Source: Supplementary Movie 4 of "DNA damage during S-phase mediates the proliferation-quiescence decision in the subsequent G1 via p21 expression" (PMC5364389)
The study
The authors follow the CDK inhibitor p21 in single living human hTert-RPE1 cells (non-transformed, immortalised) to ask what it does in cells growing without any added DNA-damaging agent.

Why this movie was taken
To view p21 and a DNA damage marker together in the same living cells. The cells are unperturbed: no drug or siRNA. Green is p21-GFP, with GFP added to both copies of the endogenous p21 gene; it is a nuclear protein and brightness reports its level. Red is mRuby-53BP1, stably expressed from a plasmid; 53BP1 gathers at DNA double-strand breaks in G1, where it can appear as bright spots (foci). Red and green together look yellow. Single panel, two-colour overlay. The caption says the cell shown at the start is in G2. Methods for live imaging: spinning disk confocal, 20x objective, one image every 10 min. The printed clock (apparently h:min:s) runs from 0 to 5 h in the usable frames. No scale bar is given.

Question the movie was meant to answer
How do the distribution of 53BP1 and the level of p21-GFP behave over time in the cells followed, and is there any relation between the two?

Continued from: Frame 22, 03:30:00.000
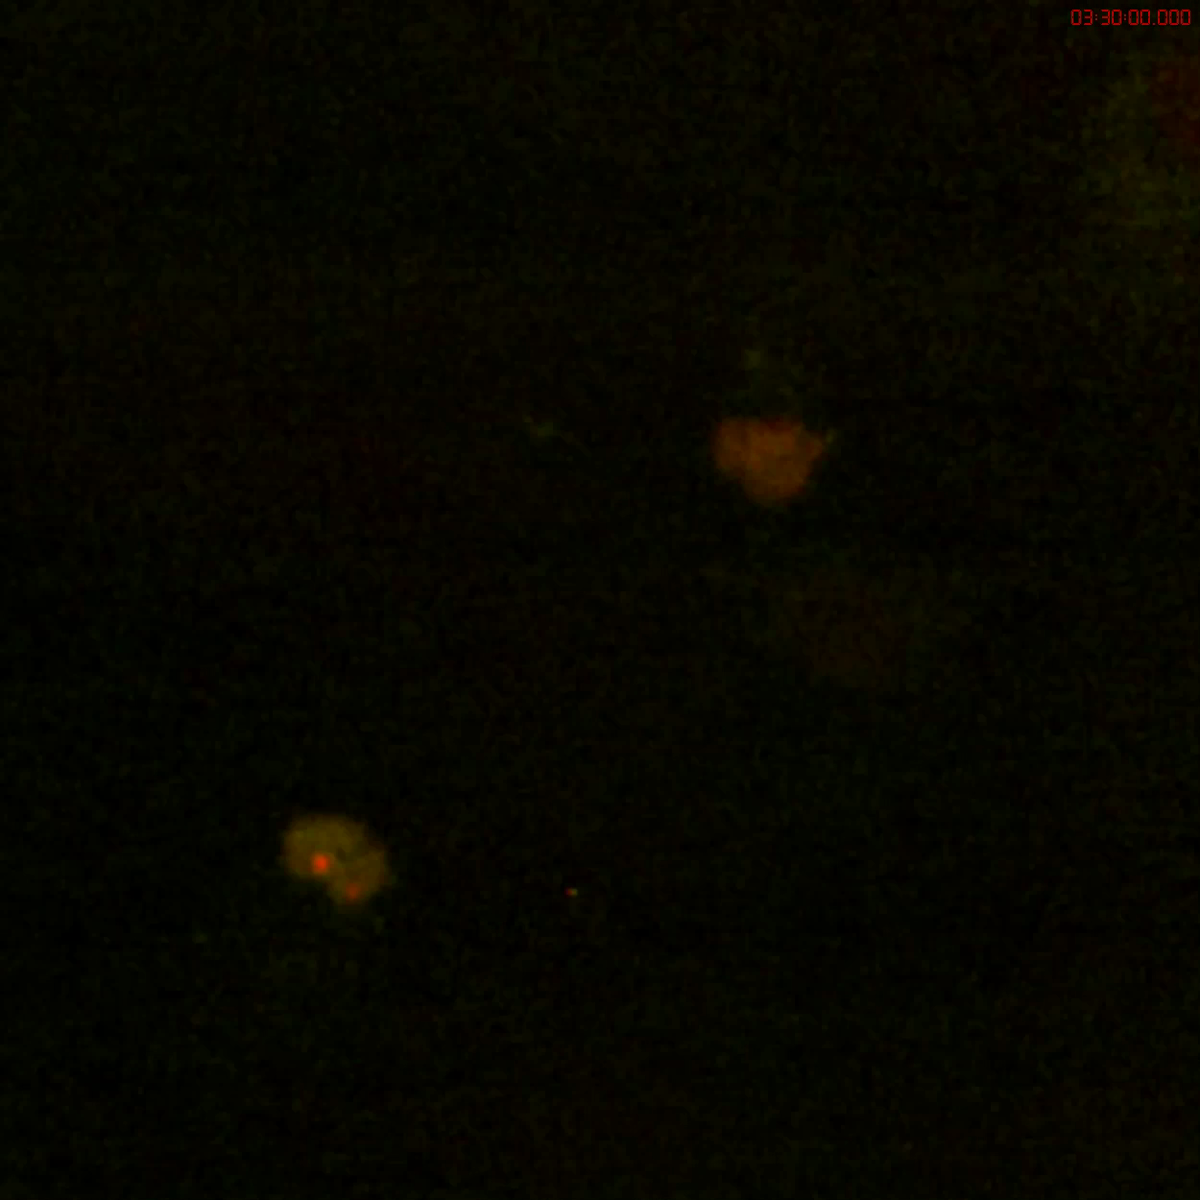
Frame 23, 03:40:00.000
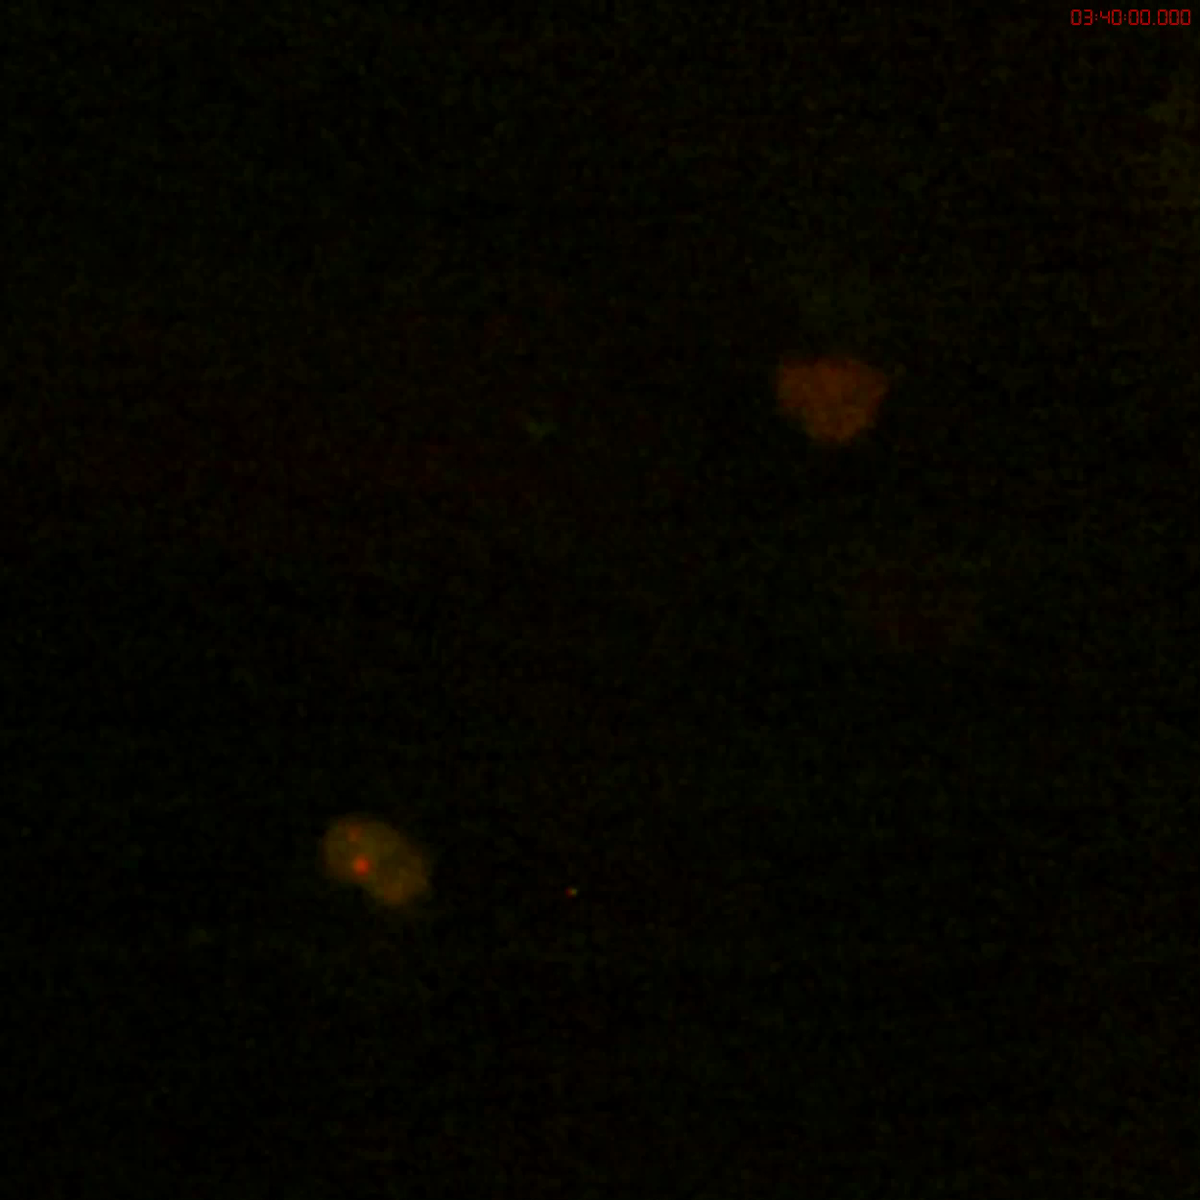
The focus-bearing daughter has almost lost 53BP1 from its first lesion, nearly two hours after that focus became clear, and now relies on the second as its main marked site. The inner focus in the larger lobe, which began as the weaker of the pair, stays compact and bright. The original edge focus in the smaller lobe, fading since 03:10, is only a vague 53BP1-rich patch, while a small, weak spot has appeared deeper in the larger lobe. Because the lobes keep their orientation, rotation of the same pair is unlikely. Four frames of steady loss at one site while the other stays sharp favour 53BP1 release, as after repair, but a tilt that hides one site and reveals another could also explain both changes. The new spot rests on a single frame.

Both daughters are about a fifth dimmer in this frame, so the absolute signal says little. Against its sister, the focus-bearing nucleus has still gained: it has nearly 1.9 times the p21-GFP, up from about 1.6. The sister remains 53BP1-dominated, with no distinct focus, so the divergence continues.

The daughters separate by about another two-thirds of a nuclear diameter. The sister's nucleus tapers toward the rear, probably under cytoskeletal force.

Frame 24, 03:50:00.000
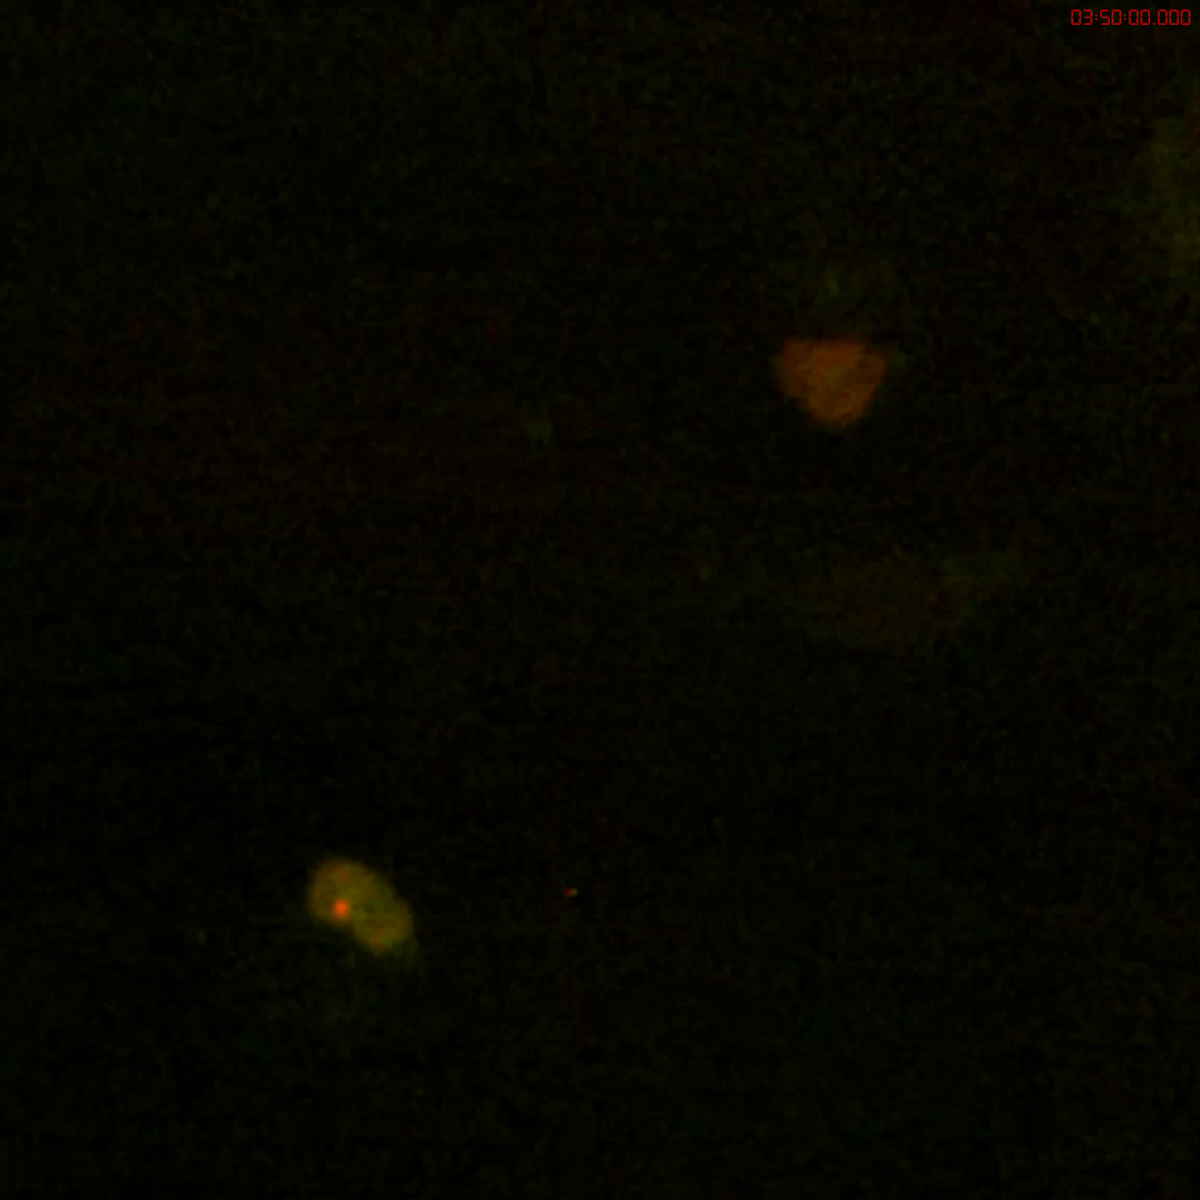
The focus-bearing daughter continues to accumulate p21 while one lesion stays marked. Nuclear p21-GFP is now about four-fifths as bright as diffuse 53BP1 throughout both lobes and about a quarter brighter than at 03:30, while the sister is almost unchanged since then. The jump from 03:40 exaggerates the rate, because both nuclei were dim in that frame; relative to the sister, p21 has climbed evenly, from about 1.6 to 1.9 to 2 times its level. Diffuse 53BP1 has not fallen, so this is a real gain in p21. p53-driven synthesis is probably outpacing p21 degradation.

The focus by the groove, once the weaker inner one, remains compact about two hours after it first became visible. The original edge focus is reduced to a vague patch in the smaller lobe, and the weak spot seen at 03:40 has also faded, so that one does not support a lasting new lesion. p21 therefore keeps rising as the brightest early focus disappears. p53 signalling may integrate damage over time, a single remaining lesion may be enough, or the lost site may be out of focus. The sister still lacks a distinct focus.

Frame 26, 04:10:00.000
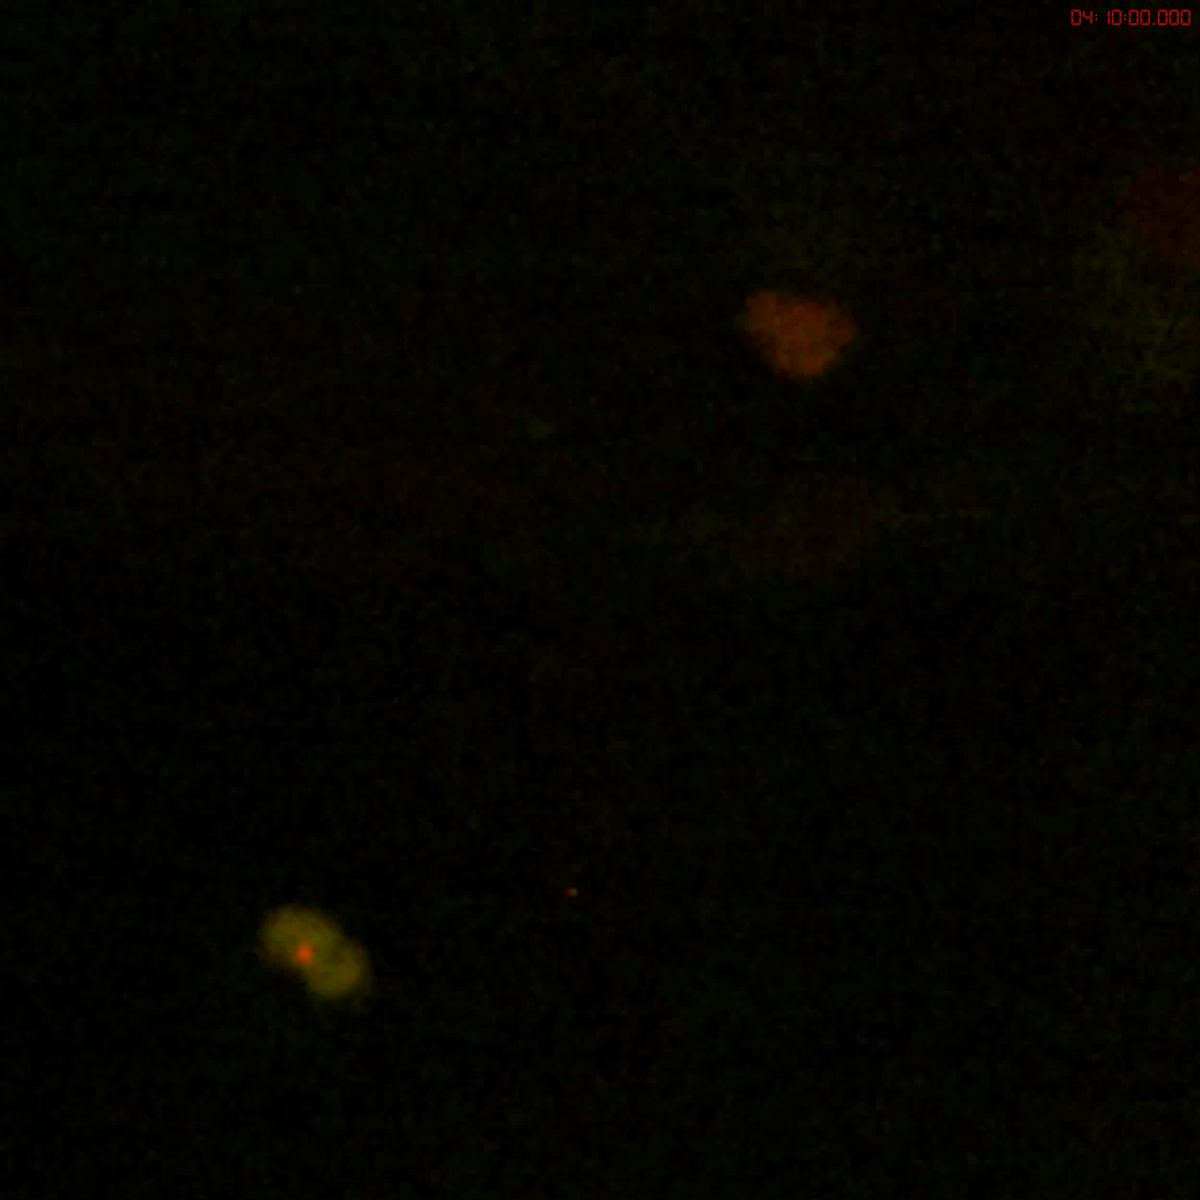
The daughters' p21 levels are diverging further, while the damaged one still has 53BP1 at its remaining lesion about 2 h 20 min after that site first became visible. p21-GFP is about four-fifths as bright as diffuse 53BP1 throughout both lobes, much as at 03:50, while the sister's p21-GFP has fallen by about a quarter and is now less than half that of the damaged daughter. A shared imaging change cannot explain this, since the damaged nucleus has not dimmed, but the latest widening comes more from the sister's lower signal than from a new gain. Diffuse 53BP1 in the damaged nucleus is steady. The p21 signal fills the nucleus rather than gathering at the focus, as expected for a soluble CDK inhibitor.

The focus keeps its place beside the groove but looks a little softer. The whole nuclear outline has softened too, so defocus is likelier than repair. The last patch at the original edge site in the smaller lobe is no longer distinct, which leaves one durable site. p21 turns over quickly (in HEK293 cells it is barely detectable two hours after protein synthesis is blocked; PMC11476297), so the raised level probably needs continuing synthesis, which one persistent lesion might be enough to sustain.

The cells keep separating, and the sister still lacks a distinct focus.

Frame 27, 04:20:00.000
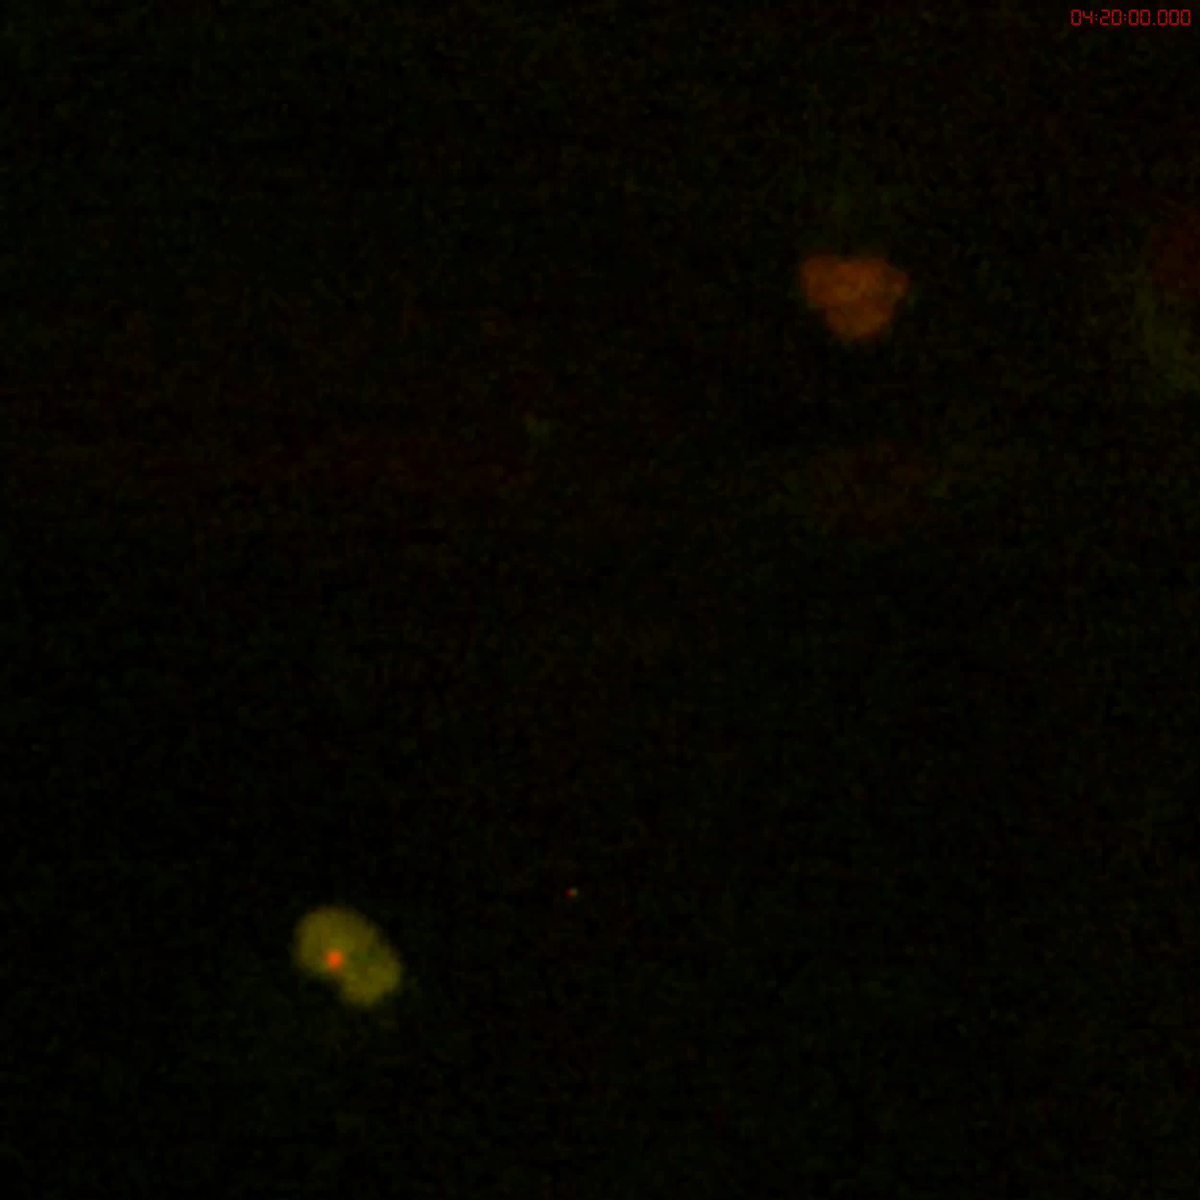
The damaged daughter is holding its raised p21 and its one durable 53BP1 focus, about two and a half hours after that site first became visible. The focus is compact again beside the groove, with its signal back to its earlier strength, which supports defocus rather than repair as the cause of the softening at 04:10. The original edge focus has not reappeared in this better focal plane, so that lesion has probably lost its 53BP1, though it could still lie above or below.

p21-GFP has reached nearly nine-tenths of the diffuse 53BP1 signal throughout both lobes. Both daughters brightened in GFP since 04:10, so little of this ten-minute step is certain. Over the half hour from 03:50, however, p21-GFP in the damaged nucleus rose by about a fifth while the sister's slipped, so p21 is still accumulating rather than levelling off.

The sister remains 53BP1-dominated without a distinct focus, with less than half as much p21-GFP. The two nuclei have separated by about another half diameter, as the cells continue to migrate apart.

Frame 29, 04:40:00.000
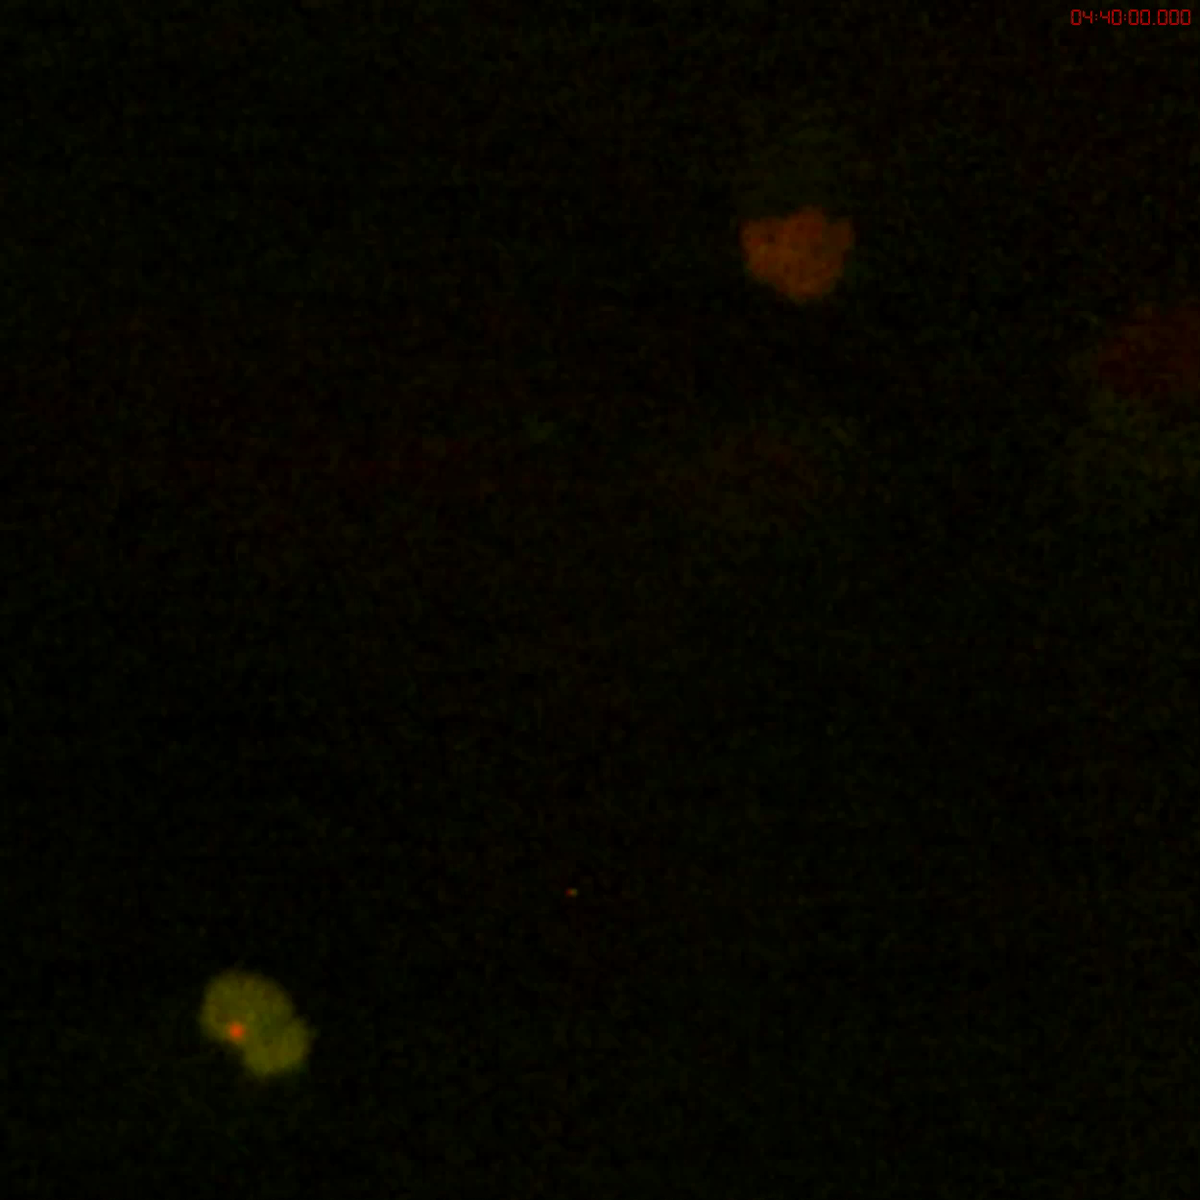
The damaged daughter is keeping its p21 raised, and its remaining lesion still holds 53BP1 about 2 h 50 min after that site first became visible. The focus stays compact beside the groove. p21-GFP is now almost equal to diffuse 53BP1 throughout both lobes. The nucleus has not brightened since 04:20, but its outline has grown by about 15%, so its p21 is spread over a larger area and the total has edged up slightly. The sister's p21-GFP has not grown, and the damaged daughter now has about 2.8 times as much. Slow accumulation in an enlarging G1 nucleus therefore fits better than a fall or a full stop in synthesis. Flattening of the nucleus as the cell spreads could also enlarge its outline.

A shallow notch now also indents the side opposite the groove, making the waist between the lobes clearer. The cytoskeleton is probably bending the nucleus at this flexible fold as the cell moves.

The sisters have separated by about another nuclear diameter since 04:20, so neither the lesion nor the raised p21 is preventing movement. The sister remains 53BP1-dominated with no distinct focus, and the small dim spots in its nucleus may be nucleoli. The difference in p21 between the siblings persists, though one pair still cannot show that the lesion causes it.

